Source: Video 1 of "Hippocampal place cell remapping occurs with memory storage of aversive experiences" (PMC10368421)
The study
The authors image calcium in CA1 neurons of the hippocampus in freely moving Long-Evans rats on a rectangular maze. They compare cell activity across sessions before and after a mild footshock, given with or without the amnestic drug scopolamine, or a neutral barrier.

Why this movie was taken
It shows the behaviour and the imaging data together, for one rat alternating along the maze's short path (250 cm) between two rewarded corners. The session type and any treatment are not stated. Neurons express the calcium sensor GCaMP7s (synapsin promoter, AAV9; brighter when calcium rises), viewed by a head-mounted miniscope through an implanted 1.8 mm GRIN lens. A: rat position (red dot) on the track. B: motion-corrected fluorescence. C: CaImAn-processed cell contours, modulated by denoised calcium trace. D: activity of 290 neurons, one per row, sorted by the running direction (teal or pink) and track location assigned to each; the central grey band marks current time. The printed clock runs from 102 to 187 s. No scale bar is shown.

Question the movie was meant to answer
How, if at all, does activity across the imaged CA1 neurons relate to the rat's position and running direction?

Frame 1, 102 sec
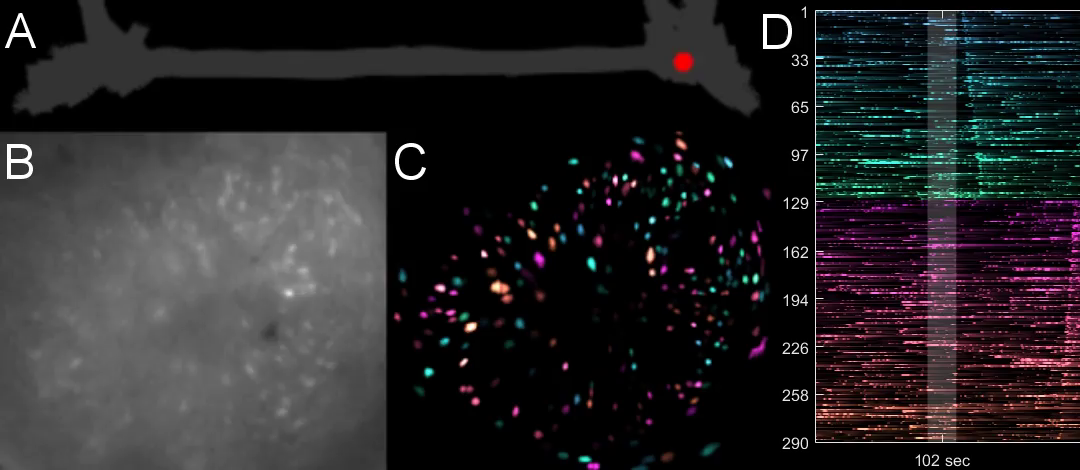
The rat is at one rewarded corner, between runs or about to start one, and its CA1 population is active without any clear spatial order. CA1 pyramidal cells combine input from CA3 and entorhinal cortex. In other work, many fire only within a particular stretch of track, their place field, and on linear paths often in just one running direction. Spikes open calcium channels, and GCaMP7s brightens as it binds the calcium that enters; its slow decay means each signal outlasts the spiking that caused it. The synapsin promoter is not specific to pyramidal cells, though most of these neurons probably are.

At 102 s, cells from both direction groups are lit together and intermingled across the imaged tissue, so neighbours need not share a preference. Activity under the time marker is scattered through the rows, as might be expected in a rat pausing for reward, when CA1 often fires outside its running sequence; a pause cannot be confirmed from one frame. If time runs rightward, a steep, aligned band in the first group follows shortly, and another in the second group comes later, possibly successive opposite runs. Because the rows were sorted by tuning, the real test is whether the same order returns on each lap, in the matching direction.

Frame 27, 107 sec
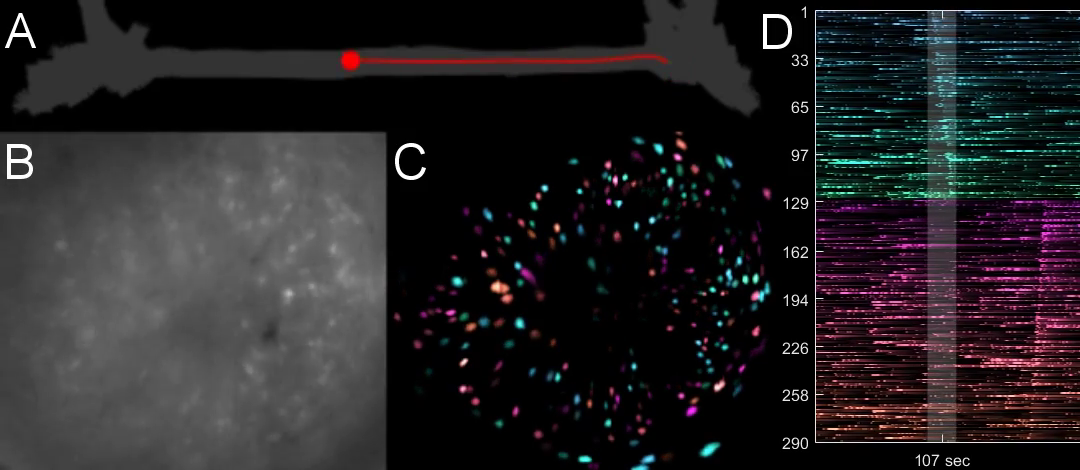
The rat leaves the rewarded corner and runs along the straight, and CA1 shifts from mixed pause activity toward the group assigned to this running direction. The rat lingers until about 105 s, confirming the pause, then reaches mid-track by 107 s. Many first-group cells light up during the run, scattered among cells that stay dark or dim, while several second-group cells fade. The switch is incomplete: some second-group cells stay bright and at least one brightens.

The first group's slanted band now crosses the time marker, and the newly lit cells come largely from its earlier rows, as expected if neurons fire in turn along the path. In other work, running brings theta rhythm, and CA3 and entorhinal inputs drive each place cell within its field while inhibition restrains others; neither is measured here. Persistent signals may partly be slow GCaMP decay. Speed or elapsed time could also order this single run, so repeats and the return trip matter.

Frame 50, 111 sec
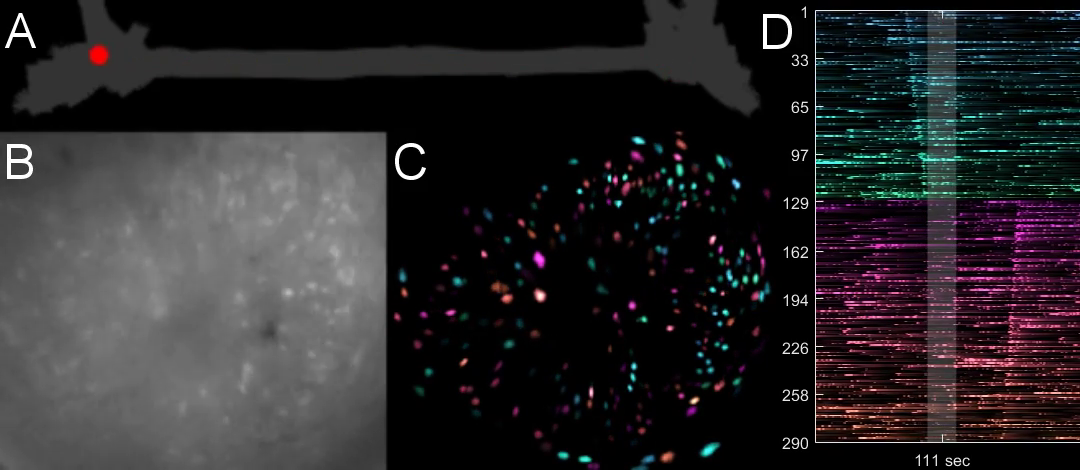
The run ends and CA1 leaves its ordered sequence for a mixed state at the opposite rewarded corner. The rat covers the rest of the straight by about 108 to 109 s and then stays near the corner. The first group's slanted band has moved just behind the time marker, which confirms that time runs rightward and that this sequence spanned the few seconds of running.

As the rat settles, several first-group cells fade while others stay bright, and two neighbouring second-group cells light up in turn, at about 109 and 110 s, before any return run. Their signals last into 111 s, so they began during the stop and are not leftovers from the run. They may encode the corner or reward, or fire in the brief population bursts that in other work accompany sharp-wave ripples during pauses; calcium imaging this slow cannot tell these apart. So the direction labels seem to predict activity best during running. The second group's band is still several seconds ahead, leaving the return trip as the test.

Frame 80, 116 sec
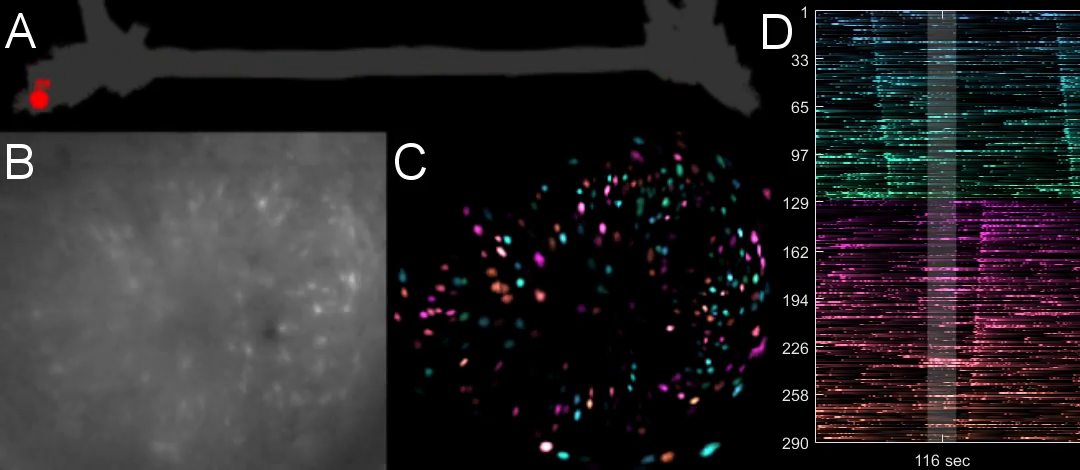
The rat moves from the mouth of the side arm into the arm, and CA1 takes on a new pattern in which more second-group cells are active before any return run. The rat leaves the corner at about 111 s, is inside the arm by 113 s and works its way to the far end by about 116 s.

At about 113 s, roughly a sixth of the second-group rows brighten within a second, some of the cells clustered and others far apart, while some first-group cells fade and others stay lit. In the rows, a narrow block of second-group neurons switches on near 114 s and continues toward the return band, about 5 s ahead. The shared onset could come from a population burst, but signal this sustained needs repeated firing, perhaps tied to this place, reward or preparation to leave. In other rat CA1 recordings GCaMP7s decays over several hundred milliseconds [PMC9908073], so decay alone would not hold it for seconds. The coming band slants opposite to the first group's, as expected if the rows follow track location and the path is retraced.

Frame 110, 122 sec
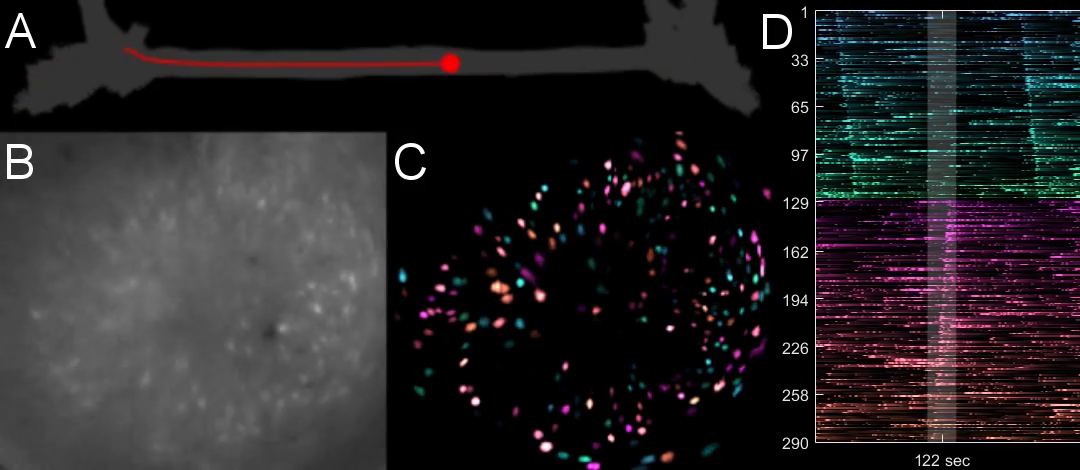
The rat makes the return run, and CA1 recruits its second-group neurons in their own sequence, passing the test set earlier. The rat stays in the arm until about 118 s, creeps out to the mouth of the straight by 120 s, then speeds past mid-track by 122 s.

As it does, the second group's slanted band reaches the time marker, later-numbered rows leading. The first group shows no matching band, though the rat is retracing the same stretch. Several second-group cells brighten, scattered through the tissue, while many first-group cells fade; others stay lit. Place alone therefore cannot explain the pattern; direction matters, perhaps because CA3 and entorhinal inputs carry different route or heading information each way.

The narrow second-group block from the stop does not end when the rat leaves the side arm; it is still bright as the rat runs along the straight. The corner alone therefore cannot be driving it. Its rows belong early in the return order, so place drive on the straight may have taken over from whatever excited these cells in the arm.

One second-group cell at the lens edge lights by 117 s, before the run, so direction labels remain imperfect. Repeated laps are still needed.

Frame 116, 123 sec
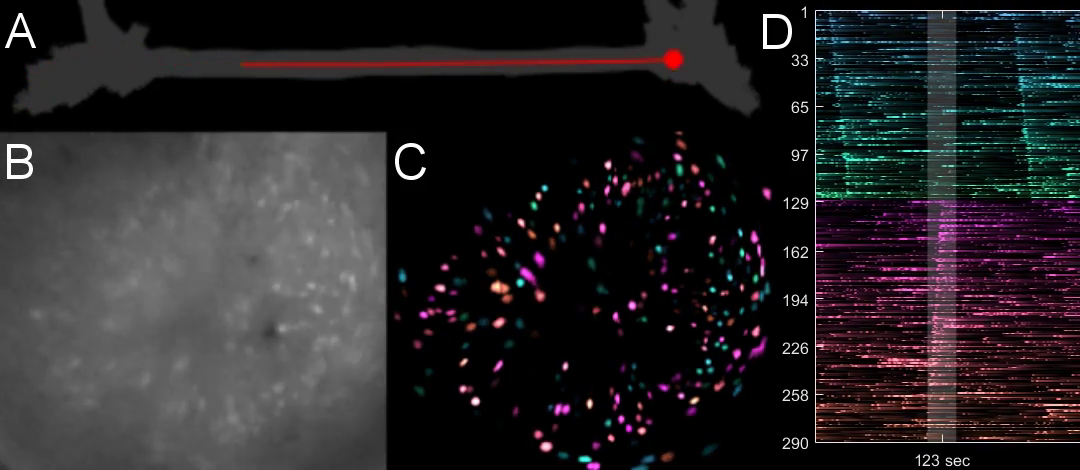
The rat completes the return run to the corner where it began, and CA1 reaches the end of its second-group sequence. In about a second the rat covers the second half of the straight, while the earliest second-group rows, last in this direction's order, come on under the time marker.

In the tissue, an elongated second-group cell and a neighbour brighten as the rat passes about four-fifths of the straight, and stay bright to its end. The elongated cell had also brightened, more weakly, at about 106 s when the rat crossed the same stretch the other way, so its place drive may not depend wholly on direction. Other late-sequence cells brighten at the lens edge and in the lower field, so cells active on the same stretch lie both close together and far apart.

Earlier second-group cells mostly stay lit, with only a few dimming. At this running speed GCaMP7s decay probably outlasts passage through a field, stretching the apparent overlap. The first group still shows no matching sequence; its next band lies roughly 11 s ahead and will test whether the order repeats.

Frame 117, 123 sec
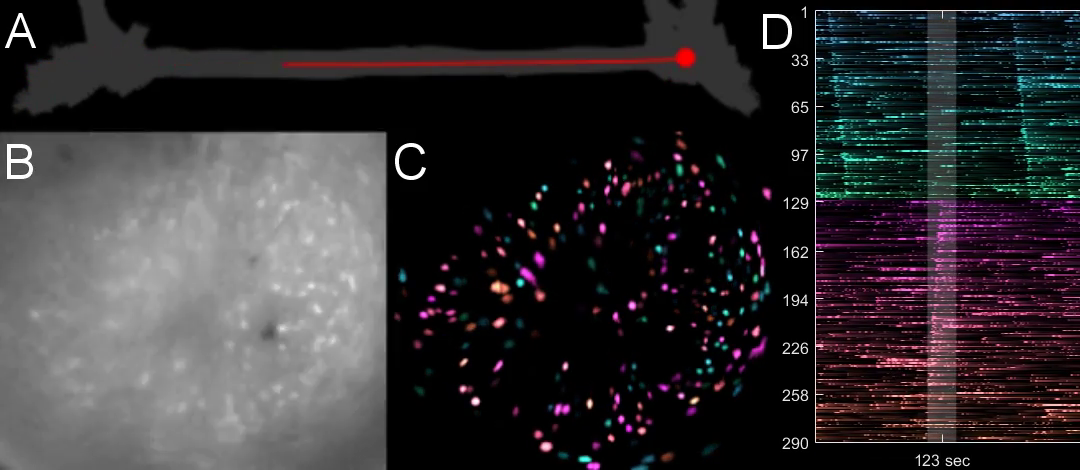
The rat brakes as it enters the corner, and CA1 keeps nearly the same set of active neurons over this fraction of a second. Its speed falls to less than a third of the running value as it arrives. The late second-group cells stay lit, and the rows under the time marker barely change.

The raw fluorescence nevertheless rises by about a third or more across the whole field in this single step, in the tissue between cell bodies as much as in them, without matching recruitment in the extracted cells. That argues against a population burst of these neurons. Synchronous calcium in dendrites and axons, or out-of-focus cells, could contribute, but so even and abrupt a rise fits a change in illumination better as the head decelerates. The persistence of the late-sequence cells is expected from slow GCaMP7s decay and does not show continued firing at the corner.

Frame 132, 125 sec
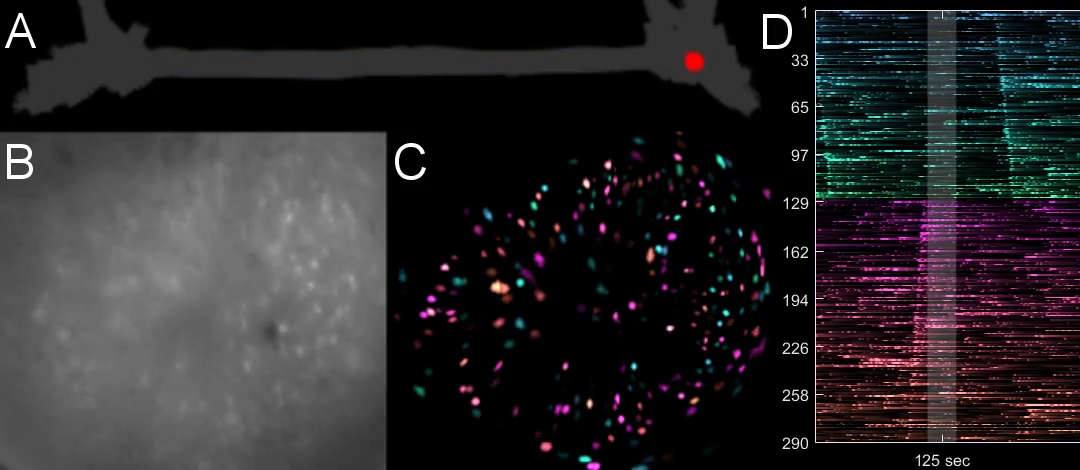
The rat has stopped at the corner, and CA1 lets its running sequence decay into a mixed pause state. The elongated second-group cell recruited late in the run dims over these two seconds, as does another second-group cell far away at the lens edge, while the band in the rows passes behind the time marker. Such a gradual fade is expected if place-specific drive ended on arrival and GCaMP7s slowly released its calcium, though reduced firing need not mean silence.

Decay is not uniform. Some second-group cells stay bright, including the elongated cell's own neighbour, and one elsewhere lights up around 124 s, when running is over. As at the opposite corner, these cells may signal the corner, reward or pause-related bursts.

The peak of the field-wide brightening seen at the corner entrance is gone within two or three frames, probably too fast for GCaMP7s decay, but the field stays brighter than during the run. This favours an illumination change over neural activity. The first group's next band remains several seconds ahead.

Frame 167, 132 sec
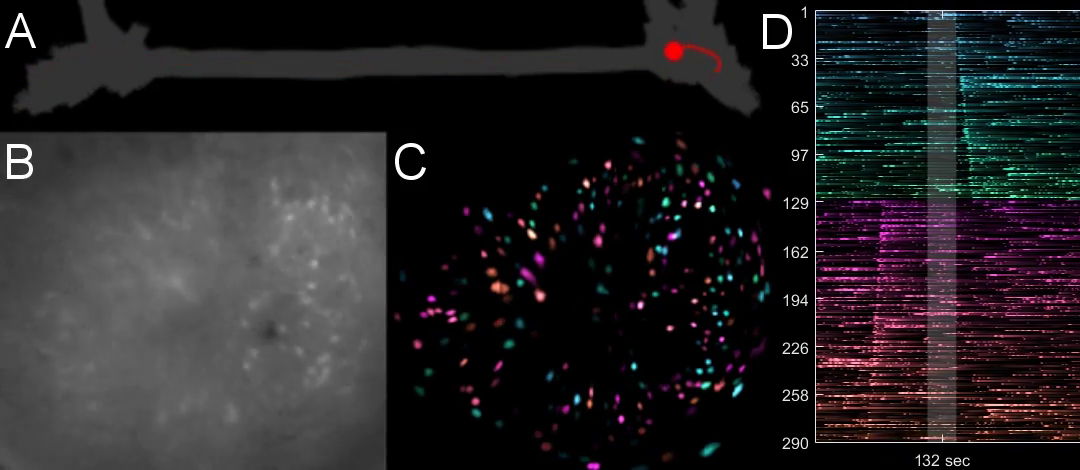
CA1 stays in its mixed pause state while the rat moves about the corner, and the running sequence waits for the run. From 127 to 131 s the rat makes short excursions toward each side of the corner, and by 132 s it turns back to the mouth of the straight. Cells of both groups remain lit, but no slanted band crosses the time marker.

Individual cells still change. A first-group cell at the lower lens edge lights by about 128 s and stays bright, whereas another, on the opposite side of the tissue, brightens and then fades. An elongated second-group cell, probably the one recruited late in the return run, brightens again around 131 to 132 s as the rat nears that end of the straight. This may be place drive that is not strictly bound to running direction, or a pause-related burst.

Movement alone thus does not launch the ordered sequence. The first group's band is only about 2 to 3 s ahead, with its early rows leading again, so the repeat test is imminent.

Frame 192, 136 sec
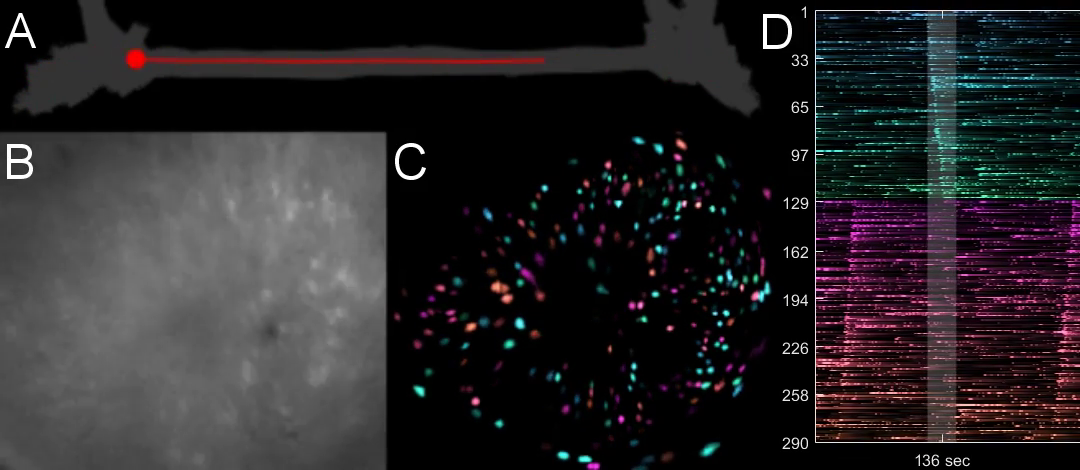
CA1 repeats its first-group order as the rat makes a second run in the original direction, passing the repeat test. The rat hesitates around the mouth of the straight until about 133 s, then covers nearly all of it in about 2.6 s. During the run the first group's slanted band crosses the time marker, early rows again leading. About three-quarters of first-group rows brighten, against about a third of second-group rows, which form no matching band.

In the tissue, first-group cells brighten at widely separated sites: several around mid-run at the lower lens edge, others at the opposite edge by arrival. Some second-group cells near the centre fade, but others stay lit. The elongated second-group cell brightens at 134 s on the same stretch of straight where it lit on the first run each way, so for this cell place matters more than direction.

Recurrence after a return trip and a long pause suggests stable, direction-dependent drive, probably from the same CA3 and entorhinal inputs selecting each cell at its place. The two runs were similarly fast, however, so elapsed time remains hard to separate from location for most cells, and the row sorting may include these laps. The second group's next band lies nearly 20 s ahead.

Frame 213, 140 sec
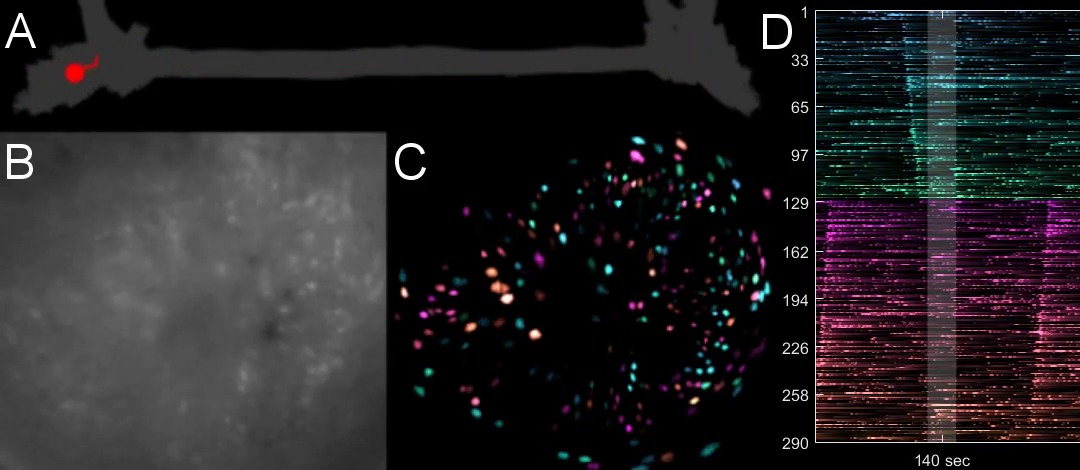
As the rat leaves its run for the side arm, CA1's first-group sequence ends and some second-group cells come on before any return run. The rat slows at the mouth of the straight around 137 to 138 s and is well into the side arm by 140 s. The first group's band passes behind the marker and several of its cells dim, but the group as a whole stays about as active as the second, so the change of state is partial.

A cluster of highest-numbered second-group cells, already partly lit in the run, brightens further from about 137 s, and another nearby joins around 139 s. In the rows, a block near this end of the group starts around 138 to 139 s, although the return band is still roughly 15 s away. This is not the block that came on at the earlier stop: those rows, nearer the middle of the group, stay dim. The rat is at the same end of the track but recruits largely different cells, so the corner or its reward does not evoke one fixed pattern. Exact place in the arm, events during the stop or internally generated bursts may select them.

The raw field again brightens on arrival, then dims within a couple of seconds without matching recruitment, probably an illumination or focus change.

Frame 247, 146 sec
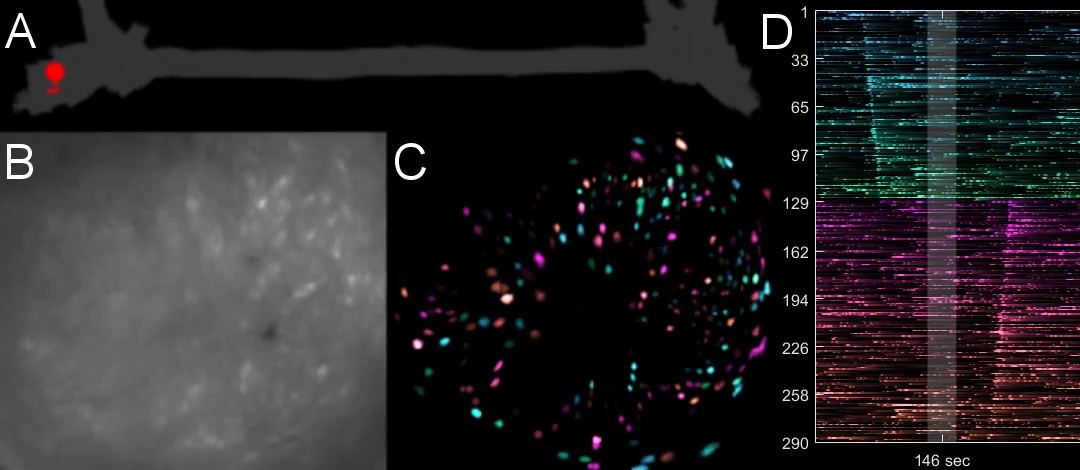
CA1 produces a broad surge of activity in both direction groups as the rat reaches the far end of the side arm, although no run is under way. The rat arrives there by about 142 s, is nearly still around 144 to 145 s, and begins to move back by 146 s. Between about 141 and 142.5 s roughly a quarter of the cells in each group brighten, and first-group activity, which had nearly lost its run-related rise, climbs by more than 40%. No slanted band crosses the time marker; the second group's return band is still roughly 8 to 10 s ahead.

Neighbouring first-group cells near the upper lens edge are among those recruited and mostly stay lit, as are two second-group cells at separate lens edges. Meanwhile a cell of the late second-group cluster fades. Such joint onset across groups could be a pause-related burst of the kind that in other work accompanies sharp-wave ripples, or a shared response to this spot, reward or stopping; calcium imaging this slow cannot order spikes within it. Signals lasting seconds favour repeated firing afterwards, with GCaMP7s decay prolonging them. The corner thus engages changing subsets rather than one steady set.

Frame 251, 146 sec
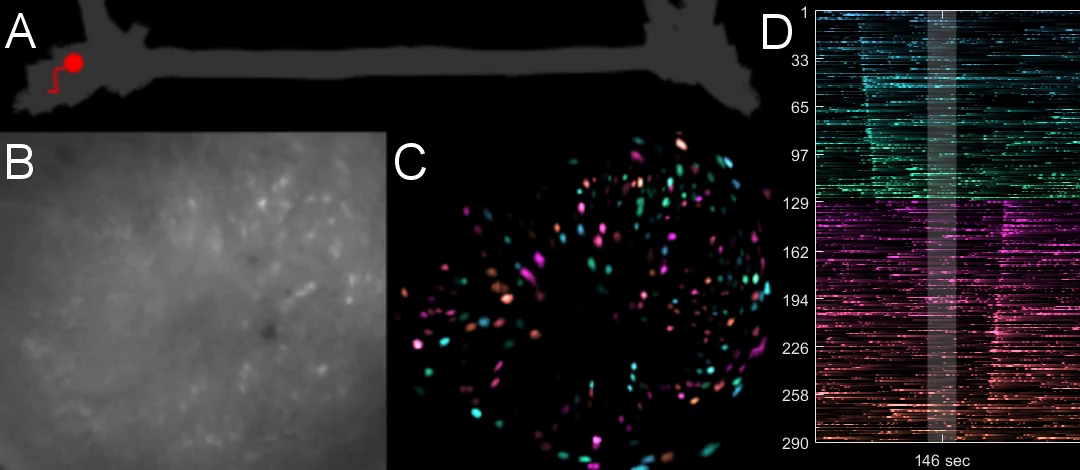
CA1 largely keeps its end-of-track state as the rat starts moving back up the side arm, but one cell switches on strongly over this fraction of a second. An elongated second-group cell, the one that lit late in the return run, brightens beside a neighbour that was already bright. Its field on the straight lies toward the opposite corner, so it is now active far outside that field, perhaps in a pause-related burst, or because movement or this corner also drives it. One onset cannot settle that.

Meanwhile another second-group cell, among those active since the rat reached this end, dims steadily while the rat leaves the spot where it had been nearly still. This fits drive tied to that spot or to immobility, with GCaMP7s shedding calcium gradually.

The raw field brightens and recovers within a few frames without matching recruitment, so this is probably illumination or focus rather than neural activity. The return band remains roughly 8 s ahead, so starting to move has again not launched the sequence.

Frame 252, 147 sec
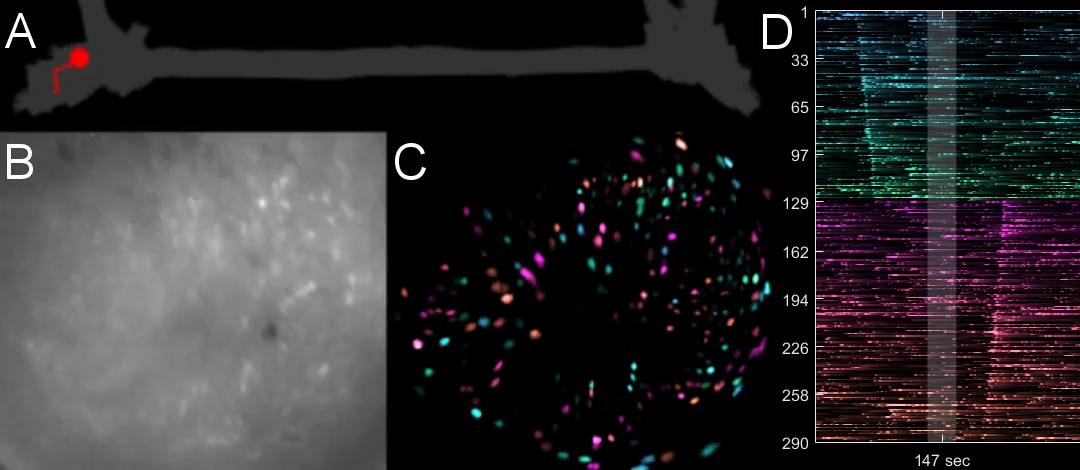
CA1 holds its end-of-track pattern as the rat takes another small step up the side arm toward the straight. Most extracted cells of both groups stay lit with almost the same brightness, apart from the elongated second-group cell, which is still brightening after its onset a moment earlier. No slanted band reaches the time marker. The return sequence is still roughly 7 to 8 s ahead, so this slow movement inside the arm is not yet the behaviour that engages it. Neurons that stay lit probably combine continued firing at this place with slow GCaMP7s decay.

The raw fluorescence brightens again by more than a quarter across the whole tissue in one step, but the denoised cells do not follow. Similar brightening came on arrival at both ends of the track and just before this step. The tissue does not shift sideways and its fine contrast hardly changes, so a change in illumination as the head moves is the likelier cause. A focus change or diffuse calcium in surrounding dendrites and axons cannot be excluded.

